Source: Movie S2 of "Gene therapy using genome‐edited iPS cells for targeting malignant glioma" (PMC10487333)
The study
The authors compare human iPSC-derived neural stem cells (iPSC-NSCs) and mesenchymal stem cells (MSCs) as vehicles for delivering a suicide gene to glioma, using transplanted mouse brains and organotypic brain slice cultures.

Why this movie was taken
It is part of the comparison of how the two stem cell types affect tumour cells growing beside them. It is time-lapse imaging of slice cultures from brains transplanted with human glioma cells together with bone marrow-derived MSCs (BMSC2) or iPSC-NSCs. Glioma cells express ffLuc, a fusion of Venus and firefly luciferase (green); stem cells express Kusabira-Orange, hKO1 (red). The opening card and caption title say the tumour cells are U87, but the caption text says hG008; U87 is more likely. Text cards separate parts of the film; which stem cell type appears in each part should be taken from the cards. A clock is printed at lower left, reading 1 day 14 h 20 min in the last frame. The length of the white scale bar is not stated.

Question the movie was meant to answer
How do the number, shape and behaviour of the glioma cells compare over time beside each type of stem cell?

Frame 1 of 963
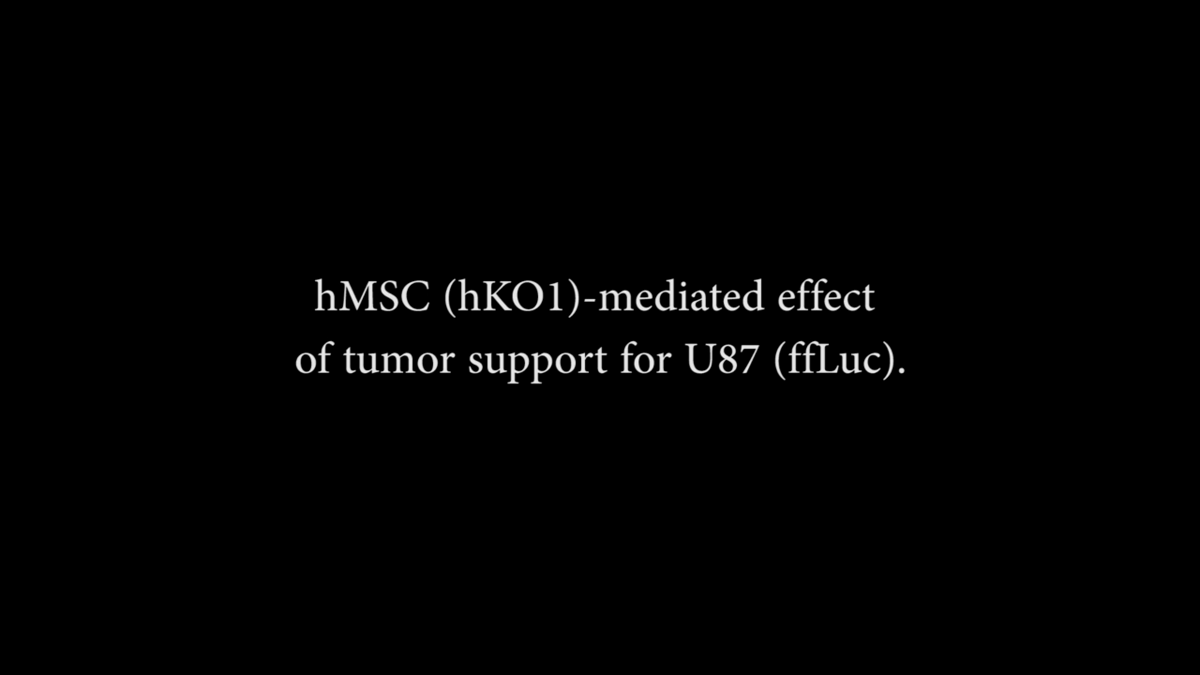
The system is a living slice of mouse brain holding two transplanted human populations: U87 glioma cells, marked by the Venus–luciferase fusion ffLuc, and bone marrow-derived MSCs, marked by hKO1. Because both markers are made by the cells themselves, they can report where each population lies, how its cells are shaped and, through division or loss, how its numbers change. A slice culture keeps much of the brain's local architecture, including glia and extracellular matrix, but has no blood flow.

Glioma cells typically extend processes, crawl through tissue and round up to divide. In other work, MSCs home toward tumours along chemokine and growth-factor gradients, which makes them attractive carriers for a suicide gene. They also behave like stromal fibroblasts, secreting cytokines and matrix that can favour tumour growth, although reports conflict and some describe inhibition. Neural stem cells also migrate toward glioma, and the comparison asks whether they make a safer neighbour.

No cells are visible yet: the opening card names hMSCs and U87, so the MSC pairing comes first. Its phrase "tumor support" is the authors' conclusion, still to be tested against glioma number, shape and movement, and against the iPSC-NSC pairing.

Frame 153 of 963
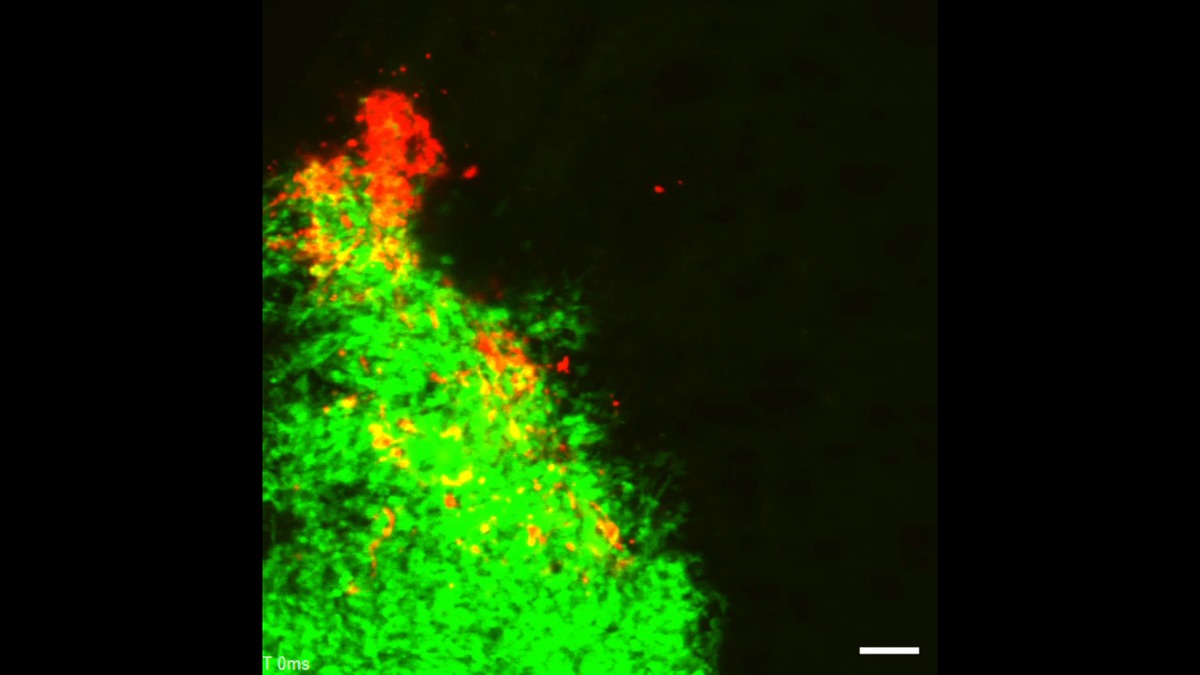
Imaging starts here (clock at 0), so this is the baseline: the glioma cells have already built a packed, continuous mass, with MSCs lodged within it and along its edge. The tumour meets the unlabelled mouse brain along a fairly sharp front, where only short tufts of thin, elongated cells or processes reach outward. That fits U87, which in other work grows as a bulky, cohesive mass rather than dispersing widely as single cells.

The MSCs are unevenly spread. Many crowd into a dense cluster at one end of the tumour border, while others sit singly or in small groups among glioma cells, some stretched like fibroblasts. This could reflect homing or simply where the cells were deposited. Small hKO1 spots beyond the margin may be stray cells or fragments. Where hKO1 and ffLuc coincide, cells probably overlap in depth; fusion or engulfment is possible but unproven.

Near-saturated ffLuc in the core hides individual cells, so the margin is the best place to judge shape and movement. Tumour support cannot be judged from one time point.

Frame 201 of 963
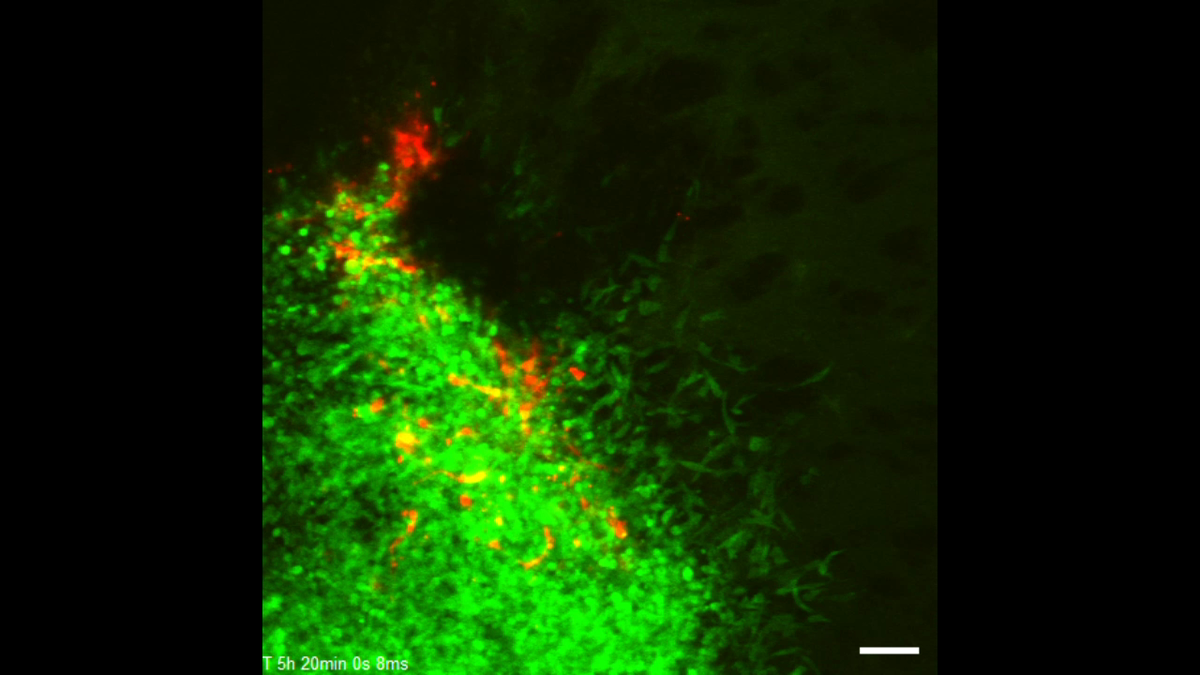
Glioma cells are leaving the compact mass and invading the neighbouring tissue as individuals. Over 5 h 20 min the short tufts at the front give way to a loose band of elongated, sometimes branched ffLuc cells, the farthest about two scale bars out. That is too fast for growth by division alone and fits migration, probably by extending a leading process and pulling the body along actomyosin. The cohesive U87 growth I inferred earlier therefore does not describe this front. Brain texture sharpens meanwhile, so a focal shift probably reveals some cells too.

Near the MSC cluster, many glioma cells look rounded. Mitosis is unlikely to explain so many at once; loss of adhesion, stress or a new focal plane could. The cluster itself shrinks and dims steadily, through dispersal, death, bleaching or focal drift, while some MSCs deeper in the tumour remain stretched. Invasion is strongest away from that cluster, so MSC support remains unproven.

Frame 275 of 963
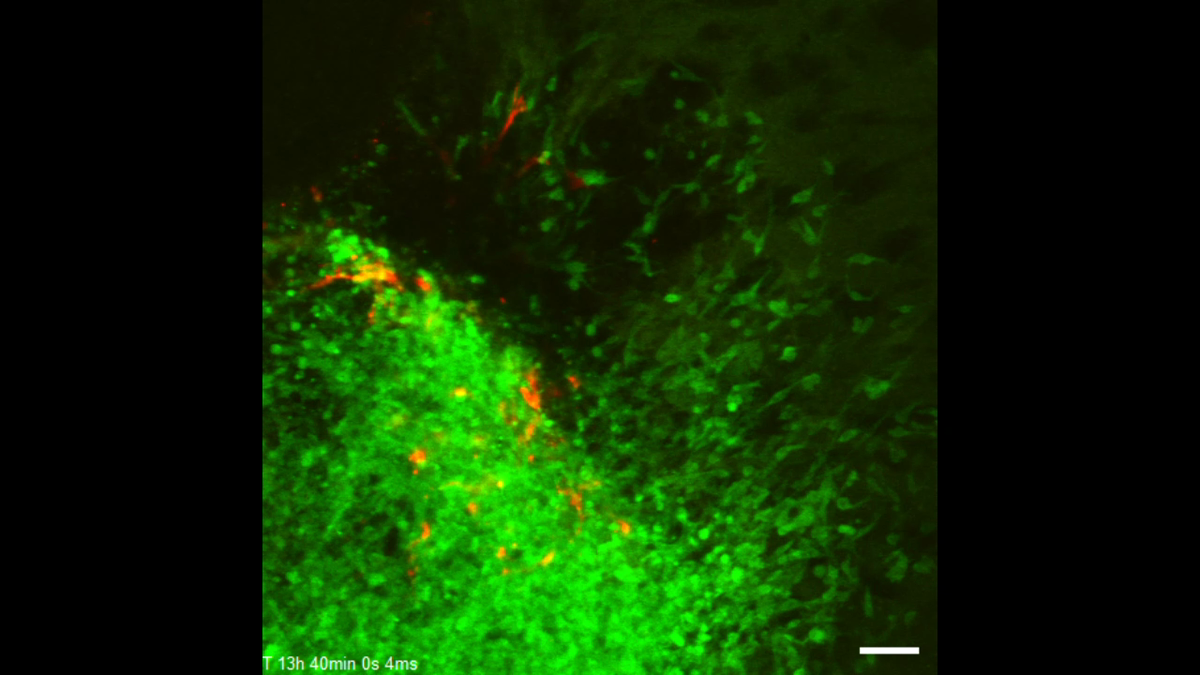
The glioma cells now invade on a broad front, and migrants keep streaming out of the mass behind the leaders. Over 8 h 20 min the loose band becomes a crowded zone, and separate cells reach at least four scale bars from the core. Their steady advance favours migration over a focal shift, but division adds cells: among the invaders, a branched cell rounds up at about 9 h, pinches into two by 9 h 40 min, and the daughters part by about 10 h. At least two others do the same, so some rounded invaders are mitotic; the rest vary from spindle-shaped to branched, probably cycling between extending a process and pulling up the body. Few cross the dark gap, perhaps a void lacking matrix to grip; most appear in the tissue around it.

The MSC cluster breaks up by about 9 h, and stretched hKO1 cells fan out from its remnant and beyond the gap, supporting dispersal as part of its earlier loss, though death is not excluded. Most share ground with glioma cells already visible there, but one MSC, first seen at about 7 h 20 min, crawls out to the field's edge with no glioma cell visible beside it at first, so MSCs do not always follow. Other MSCs stay at the tumour edge, where rounded glioma cells have given way to a compact clump. Proximity permits support but does not show it.

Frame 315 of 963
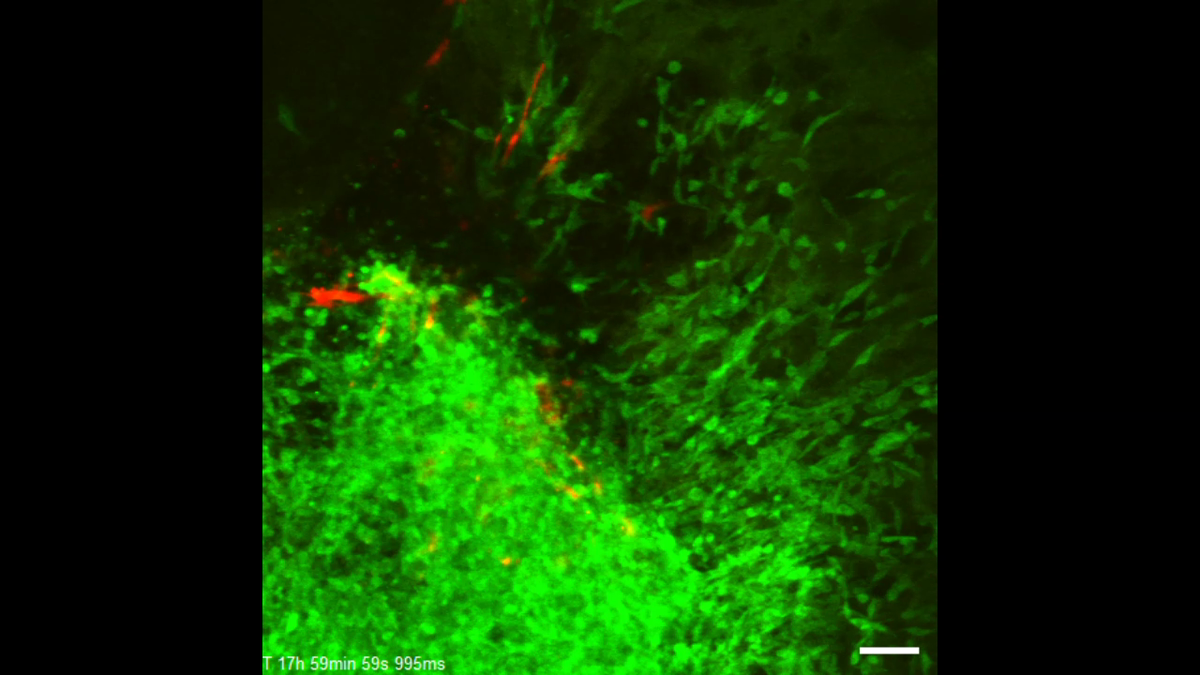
The invading glioma cells now look less like scattered individuals and more like streams. Over 4 h 20 min the zone beside the core fills in, and many of its cells become spindle-shaped and lie roughly parallel, pointing away from the tumour. Such alignment probably reflects contact guidance by tissue fibres or by neighbouring cells; in other work, gliomas follow white-matter tracts and vessels. At the margin beside the gap, one rounded cell becomes two touching bodies by 15 h 40 min, probably a division, but migration still best explains most of the spread.

At the tumour tip, an MSC stretches out of the glioma clump until about 16 h, then shortens and thickens into a compact body outside it, as expected when a mesenchymal cell contracts and releases its rear. Beyond the gap, another MSC becomes long and thin among similarly oriented glioma cells, suggesting shared tissue cues, while a third crawls away from the gap toward an MSC waiting at the field's edge. Several hKO1 signals inside the mass fade as ffLuc there intensifies, through depth changes, masking or MSC loss. Much of the invasion proceeds without an adjacent visible MSC, so direct contact seems unnecessary; secreted support remains possible.

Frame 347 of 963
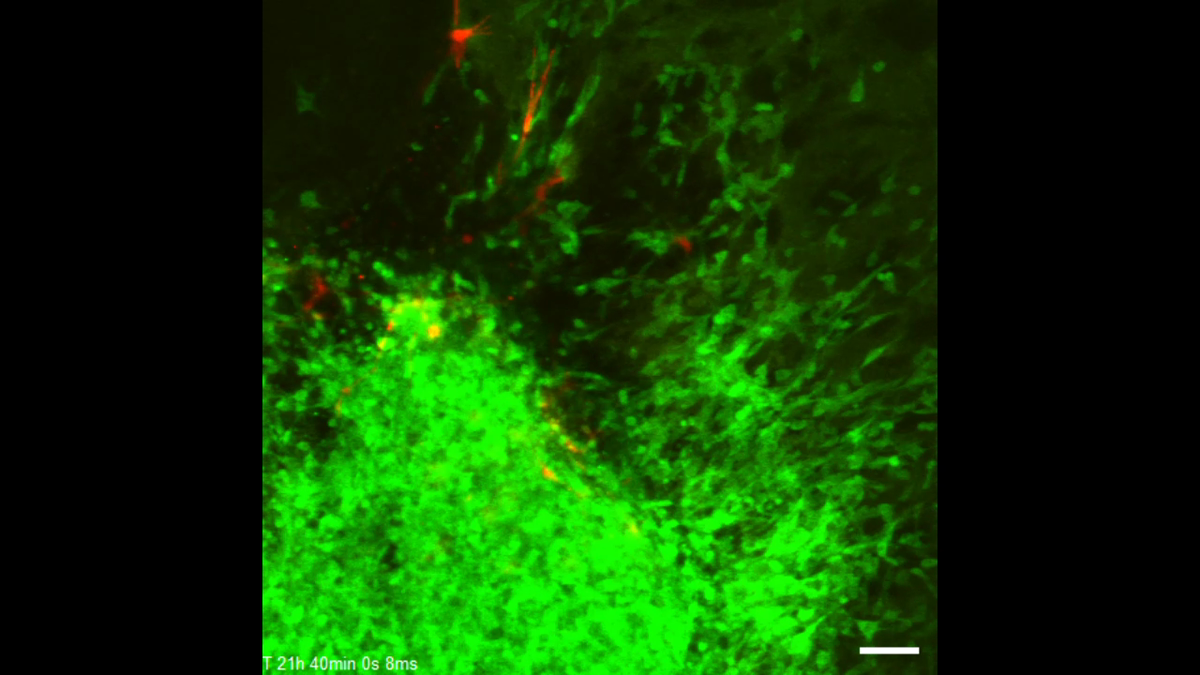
The glioma cells are now filling in the tissue they invaded, through both migration and division. The farthest migrants already lie at the edge of the field, so their further advance cannot be followed; behind them, over 3 h 40 min, cells crowd into bright, dense patches beside the core and link into branching chains farther out. Continued migration from the core probably supplies most of them, with cell-cell contacts holding chains together. Two divisions are clear in the invaded zone: one cell rounds up by 18 h 40 min and is pinched in two by 19 h 40 min, and another rounds at about 20 h and forms a pair by 21 h, its outline spreading again soon after. The core brightens too, so greater cell density, reporter level or focus may all contribute to the ffLuc rise.

The MSCs change shape individually. Beyond the gap, the crawling MSC meets the one at the field's edge at about 19 h; they then overlap as one branched mass that moves inward and spreads several processes, while the long, thin MSC forks at its outer end, as if probing two paths. Inside the tumour tip, one rounds up by about 19 h 40 min as a neighbour keeps a thin process. The compact MSC outside the tip dims and becomes irregular after that, so its earlier contraction may have preceded departure from focus or decline rather than simple crawling.

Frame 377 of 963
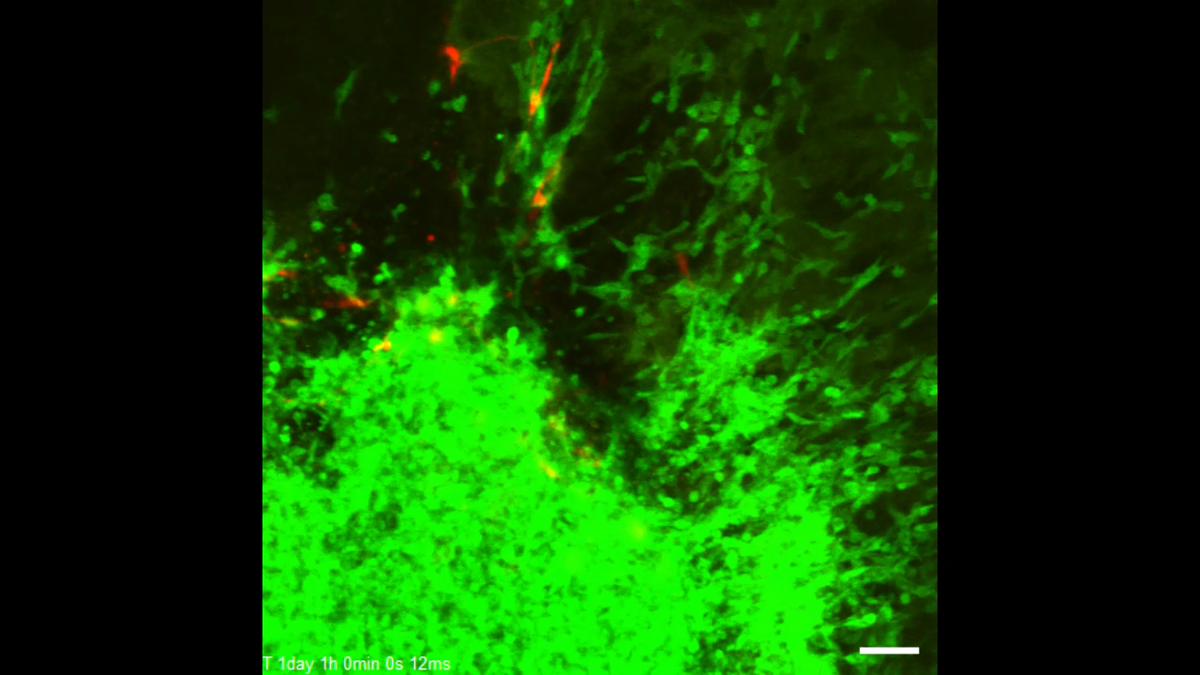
The glioma cells are condensing the territory they invaded into tumour-like masses. Over 3 h 20 min the dense patch nearest the core merges with it, while another, farther out, tightens into a compact island with a sharper edge. Between island and core, cells become sparser and rounder, so local clustering, probably through cell-cell adhesion and contraction, now adds to outward streaming. Division contributes as well: among the dispersed cells beyond the island, one rounds up and is two cells by 23 h. The core is saturated, so its brightening cannot be read as cell number.

Beyond the gap, the MSC at the field's edge loses its outward process and by 25 h extends a long, fine one to the neighbouring glioma–MSC stream, where glioma cells increasingly overlap two MSCs. This closer association could permit signalling, but support remains unproven. The dim, irregular MSC outside the tumour tip probably re-elongates into a brighter spindle, which weakens my earlier suggestion of decline. Glioma islands still form without an obvious MSC inside.

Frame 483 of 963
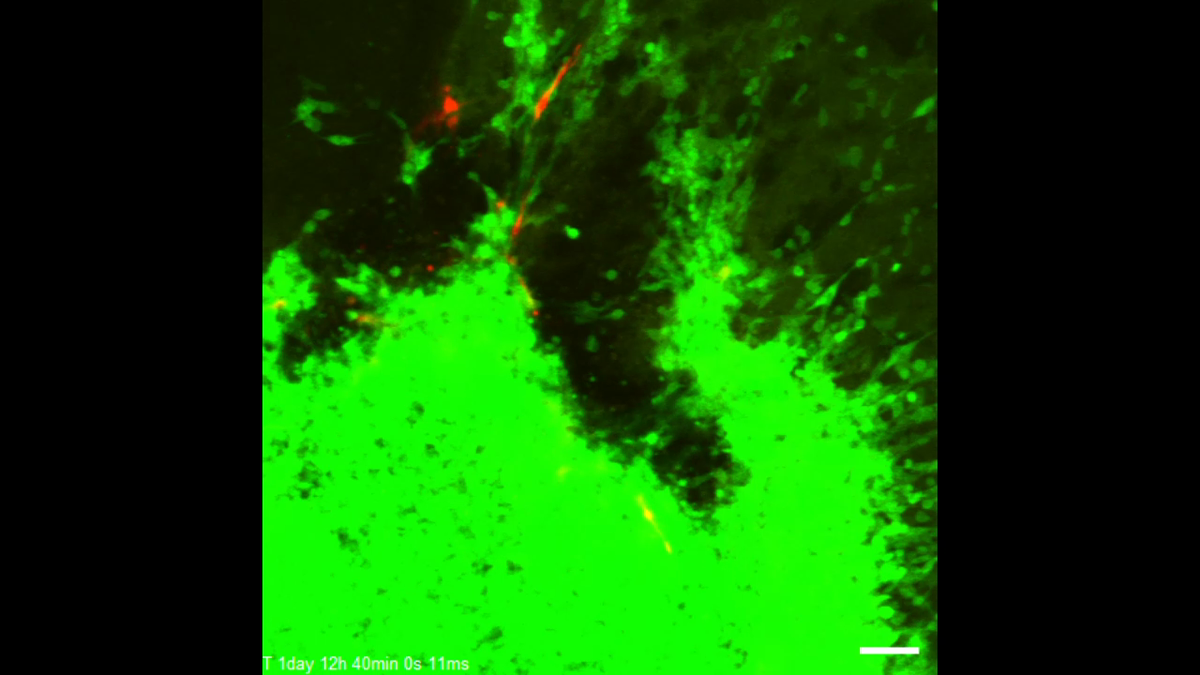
The glioma cells are now consolidating dispersed invasion into bulky tumour. Over 11 h 40 min the outer island fuses with the core, forming a lobe whose tapering arm follows the earlier stream, while the tissue around it loses scattered cells. This looks like coalescence, probably through cell-cell adhesion and contraction, with continued migration and division adding cells: in the dispersed zone one rounded cell pinches by 26 h and its daughters draw apart, though saturation prevents counting in the mass. The gap clears: fine glioma strands still span it at about 35 h but are broken or withdrawn by 36 h 40 min, consistent with traction toward the masses.

Beyond the gap, one MSC slides along its stream toward the tumour tip as glioma cells there grow out to meet it, so by 33 h a chain of thin MSCs lines the tip. An MSC beside the other lobe becomes overlapped by glioma. The MSC outside the tip contracts again by about 32 h, then dwindles, reviving decline as a possibility, though masking or depth could explain it. Contact is increasing locally, but the largest new lobe contains little visible hKO1, so MSC support remains unproven.

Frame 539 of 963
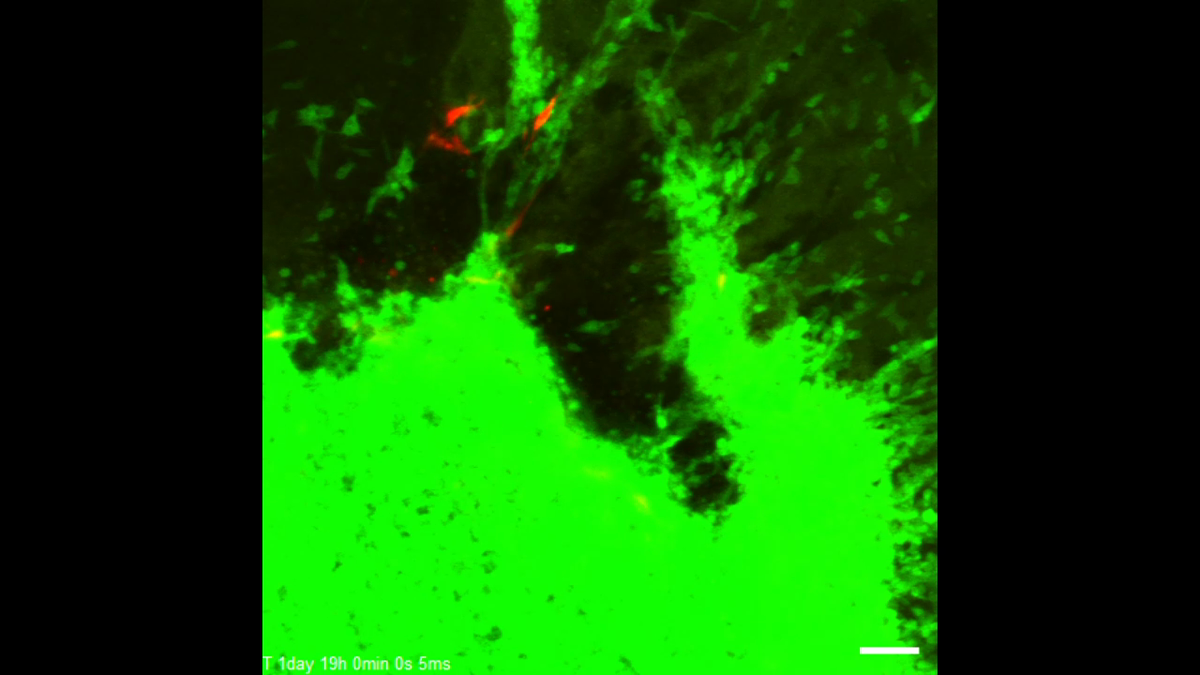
The glioma cells keep compacting the tumour while retaining, or remaking, selected connections to the dispersed cells. Over 6 h 20 min the ragged clump beside the tip settles back toward the core and the long lobe becomes narrower and denser, consistent with cell-cell adhesion and actomyosin contraction. The tip draws out into a cone, and by 41 h a thin ffLuc strand links it to the stream beyond the gap, probably a bridge under tension. The core's dark pits become fewer, through infilling or brighter signal.

The chain of MSCs proves temporary: the one along the tip's flank disappears by about 40 h, leaving an hKO1 spot, and an overlapped band then appears across the tip's base, perhaps a repositioned MSC. In the stream, another MSC shortens into a thick spindle. Near the field's edge, hKO1 resolves into two bodies; two MSCs met there at about 19 h, so this is probably that pair separating rather than a division. Glioma compaction outlasts these shifting contacts, so MSC support remains untested.

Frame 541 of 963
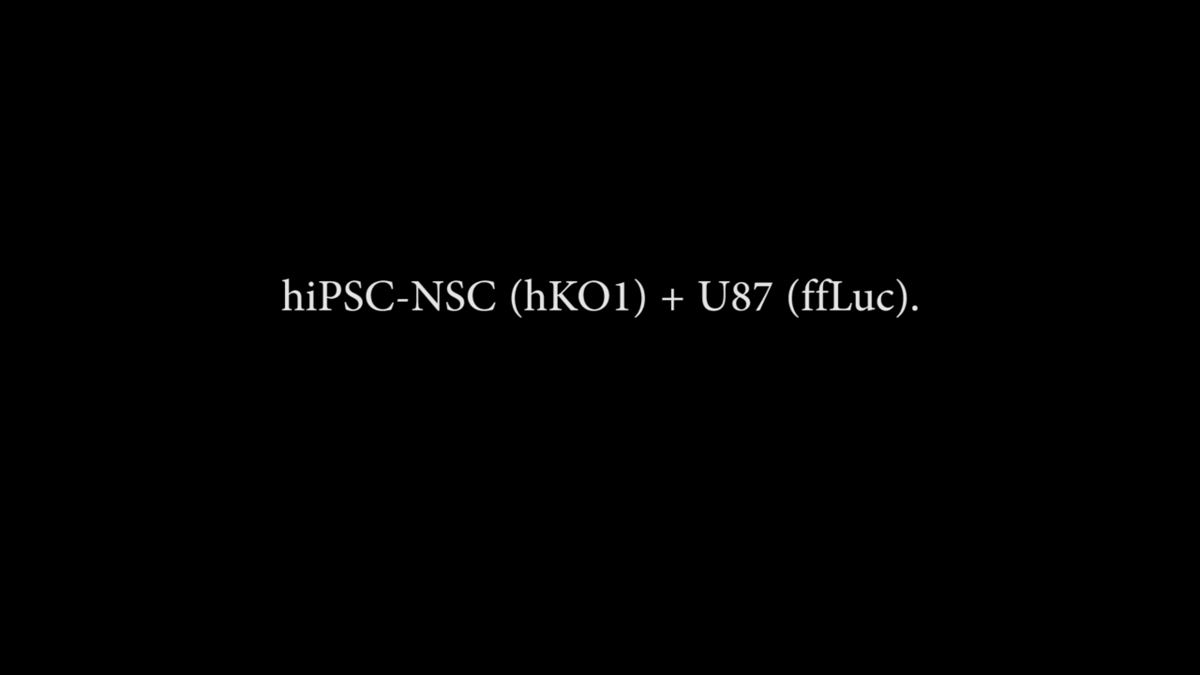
The MSC pairing ends at 43 h with the glioma cells still a dense, compacting mass with living-looking outgrowths. The system now changes to a separate co-culture, so no cell has turned into or been replaced by another. The card names U87 again, now beside iPSC-NSCs, with the same markers: ffLuc still reports glioma and hKO1 the stem cells.

The new partner belongs to the neural lineage. In other work, NSCs also home toward glioma, using cues such as CXCL12 and VEGF, but they are less like stromal fibroblasts and may extend finer processes along brain tissue. They would probably supply a different mix of matrix and secreted factors, though whether that restrains glioma is open. The card mentions no prodrug, so glioma loss could not simply be credited to suicide-gene killing.

The useful test is whether U87 invades, streams and coalesces over similar times, allowing for different starting tumour size and stem-cell density.

